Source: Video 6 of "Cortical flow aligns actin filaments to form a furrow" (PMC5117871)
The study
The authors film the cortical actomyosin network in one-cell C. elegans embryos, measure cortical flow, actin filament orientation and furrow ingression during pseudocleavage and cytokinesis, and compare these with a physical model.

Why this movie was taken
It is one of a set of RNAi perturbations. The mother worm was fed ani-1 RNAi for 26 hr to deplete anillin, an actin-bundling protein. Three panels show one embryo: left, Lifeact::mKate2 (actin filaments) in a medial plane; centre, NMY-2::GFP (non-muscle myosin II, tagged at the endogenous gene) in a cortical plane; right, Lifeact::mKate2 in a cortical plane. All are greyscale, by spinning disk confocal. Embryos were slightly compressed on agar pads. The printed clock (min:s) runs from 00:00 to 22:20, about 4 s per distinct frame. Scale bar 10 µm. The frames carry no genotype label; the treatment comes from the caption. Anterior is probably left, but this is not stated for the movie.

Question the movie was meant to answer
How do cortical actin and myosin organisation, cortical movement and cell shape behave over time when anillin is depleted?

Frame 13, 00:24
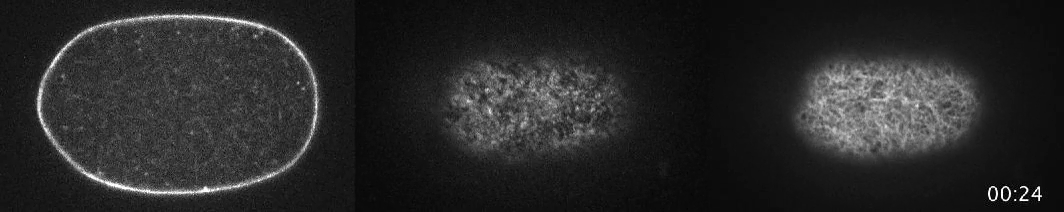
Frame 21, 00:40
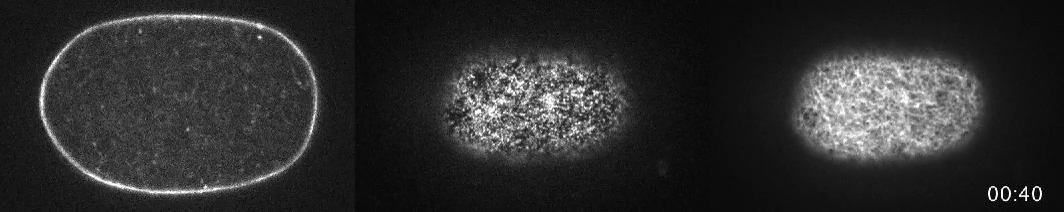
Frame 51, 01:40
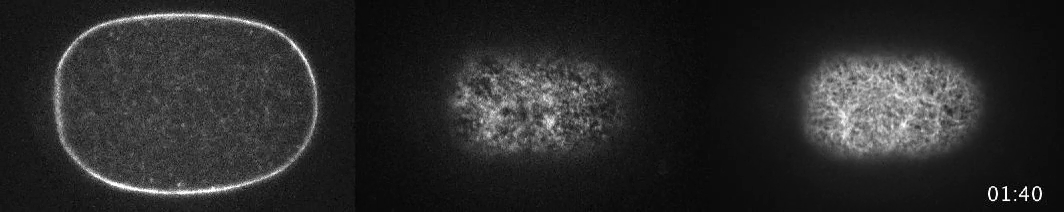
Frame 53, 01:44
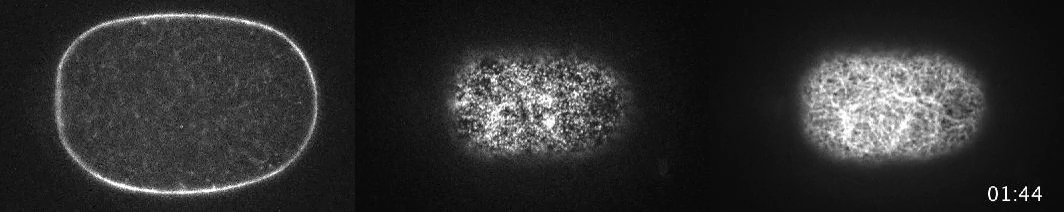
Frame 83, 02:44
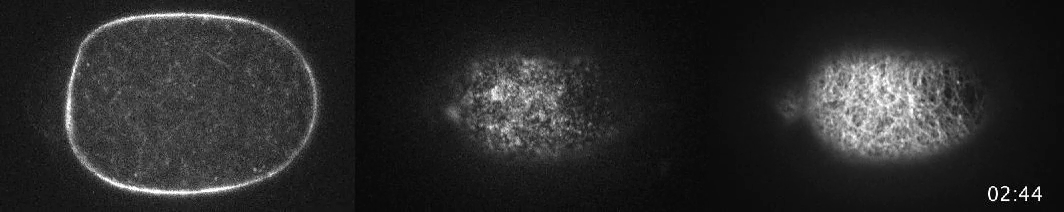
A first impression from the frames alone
The dense-myosin edge retreats while the cortex hardly moves. Seen: by 02:16 the posterior loses NMY-2 puncta, and the edge of dense myosin moves about 3 µm toward mid-cell in roughly 30 s, while nearby actin and myosin creep slightly the other way. Sustained anterior flow starts only about 03:40. Inference: local release or disassembly, not transport, starts the asymmetry here. Low anillin might uncouple loss of myosin from flow by weakening force transmission across the mesh. Cortex tilting out of focus is unlikely to explain it fully, because thin posterior bundles remain sharp.

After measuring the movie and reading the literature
Rear myosin fades before the cortex flows
In one anillin-depleted worm embryo, myosin and some actin fade in place from the rear cortex over about 40 seconds, roughly a minute before the rear cortex flows forward; two untreated embryos also lose some myosin in place, but while their cortex is already moving slowly forward, so an effect of low anillin is not shown.

Before a worm zygote polarises, its cortex is contractile all over; then the future posterior weakens and the rest pulls away. Is myosin first carried off, or lost where it stands?

In the one ani-1 embryo filmed, mostly the latter. Between about 100 and 140 s the edge of dense NMY-2 moves 3.5–6.6 µm toward the middle. The cortex beneath it creeps the other way at up to about 1 µm/min, by actin texture, myosin texture and single spots. Following cortex along the long axis and allowing for stretch, myosin ends 43–62% below expectation at five of five positions, and Lifeact 22–54% below. So an actomyosin network thins, not myosin alone, leaving a disc of sparse bundles. Anterior flow begins at about 200–220 s and nears 5 µm/min at 220–240 s.

Several measurements temper this. A quarter of the edge movement coincides with a refocusing step at 104 s. Posterior myosin was already drifting down, and the cortex crept anteriorly at under 1 µm/min just before. The medial plane shows only a modest dip. The cortex slid sideways by about 1 µm, which my one-dimensional balance ignores. Against a focus artefact, posterior actin bundles gain contrast as they dim and the outline stays put. I put local loss at about 80%. Release versus reduced recruitment, and the centrosomal cause, are untested.

That low anillin uncouples loss from flow is not established. Both measured untreated embryos also lose some myosin locally: at least 24% beyond expectation at five of seven positions in Video 3, about 30% at two of five in Video 1. In both, however, the cortex is already moving anteriorly at 1–4 µm/min, so clearing with no anterior movement was seen only in the ani-1 embryo. Video 3 begins after clearing has started, and its balance fails in late flow, so the comparison is rough. The ani-1 cortex is not passive either: its anterior margin retracts about 4 µm and it slides sideways at up to 9 µm/min before posterior flow. Its first contraction seems to pull in the anterior side.

The paper shows the cleared zone in untreated embryos and ani-1 flow only at its steady stage; the passages I read do not analyse this interval. Local downregulation followed by flow is established, and local ECT-2 reduction persists when flow is suppressed. What is left is one measured example. The decisive follow-up is the clearing-to-flow delay in many ani-1 and control embryos, with z-stacks.

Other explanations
1. Cortex tilting out of focus, about 10%. For: field-wide brightness steps with refocusing (104, 172 s); medial-plane Lifeact at the posterior falls only about 20–30% and partly recovers before flow. Against: posterior Lifeact contrast per mean rises 0.14→0.22 as the mean falls, bundles stay crisp, posterior outline radius is stable to 200 s. NMY-2 contrast is roughly flat, so it does not decide.
2. Sideways sliding bringing already cleared cortex into view, about 6%: about 1 µm of motion in the window and a row-dependent edge favour it; the disc darkening in place in consecutive frames speaks against. Not tested in two dimensions.
3. AP transport, about 2%: material moves the wrong way.
4. Stretch alone or bleaching, about 2%: stretch is 0.93–1.09; the anterior stays bright.
5. Separate question, low anillin uncouples loss from flow, about 15%. For: lag of about 100 s here, and 0 of 2 untreated embryos clear with no anterior movement. Against: one ani-1 embryo; both untreated also lose myosin locally; Video 3 starts after clearing has begun, so its lag is unmeasured; actin and myosin move together with smoothly varying velocity, so the network is connected, and its early contraction retracts the anterior side, which could itself delay posterior flow.

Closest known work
Nearest opened: PMC9799973 (Longhini & Glotzer 2022): with myosin depleted and flow strongly reduced, ECT-2 is still locally reduced near the centrosome; flow amplifies it. Same: local inhibition without flow. Differs: ECT-2, not a material-frame balance of NMY-2; no ani-1.
PMC13630317 (opened): states that symmetry breaking is local downregulation of myosin and tension, 'thereafter' the cortex flows. Same order; no ani-1 hit in the passages searched.
PMC6417861 (opened): ECT-2 clearing and cortical weakening near centrioles; NMY-2 clearing marks symmetry breaking.
PMC7848089 (opened): review; local stop of contraction, AIR-1 inhibition.
Known through these only, not opened: Munro 2004, Motegi & Sugimoto 2006, Gross 2019 (PMC6640039 tried, unavailable).
Left as new: a measured clearing-to-flow separation in a single ani-1 embryo.

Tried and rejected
Spliced or skipped frames at the kymograph steps: neighbouring frames stay correlated (0.68–0.75 at 128–136 s) and the low correlation at 176–216 s matches sideways motion. Bleaching and global brightness: handled by anterior normalisation. Spot counting: weak, because its fixed threshold follows focus. Late-flow material balance in Video 3: observed far above expected (e.g. 1.04 against 0.66), so not used as a check. My earlier wording that Video 3 myosin falls to 'about half' of expectation was too broad: that holds for 2 of 7 positions; the seven shortfalls run from about 4 to 49%.

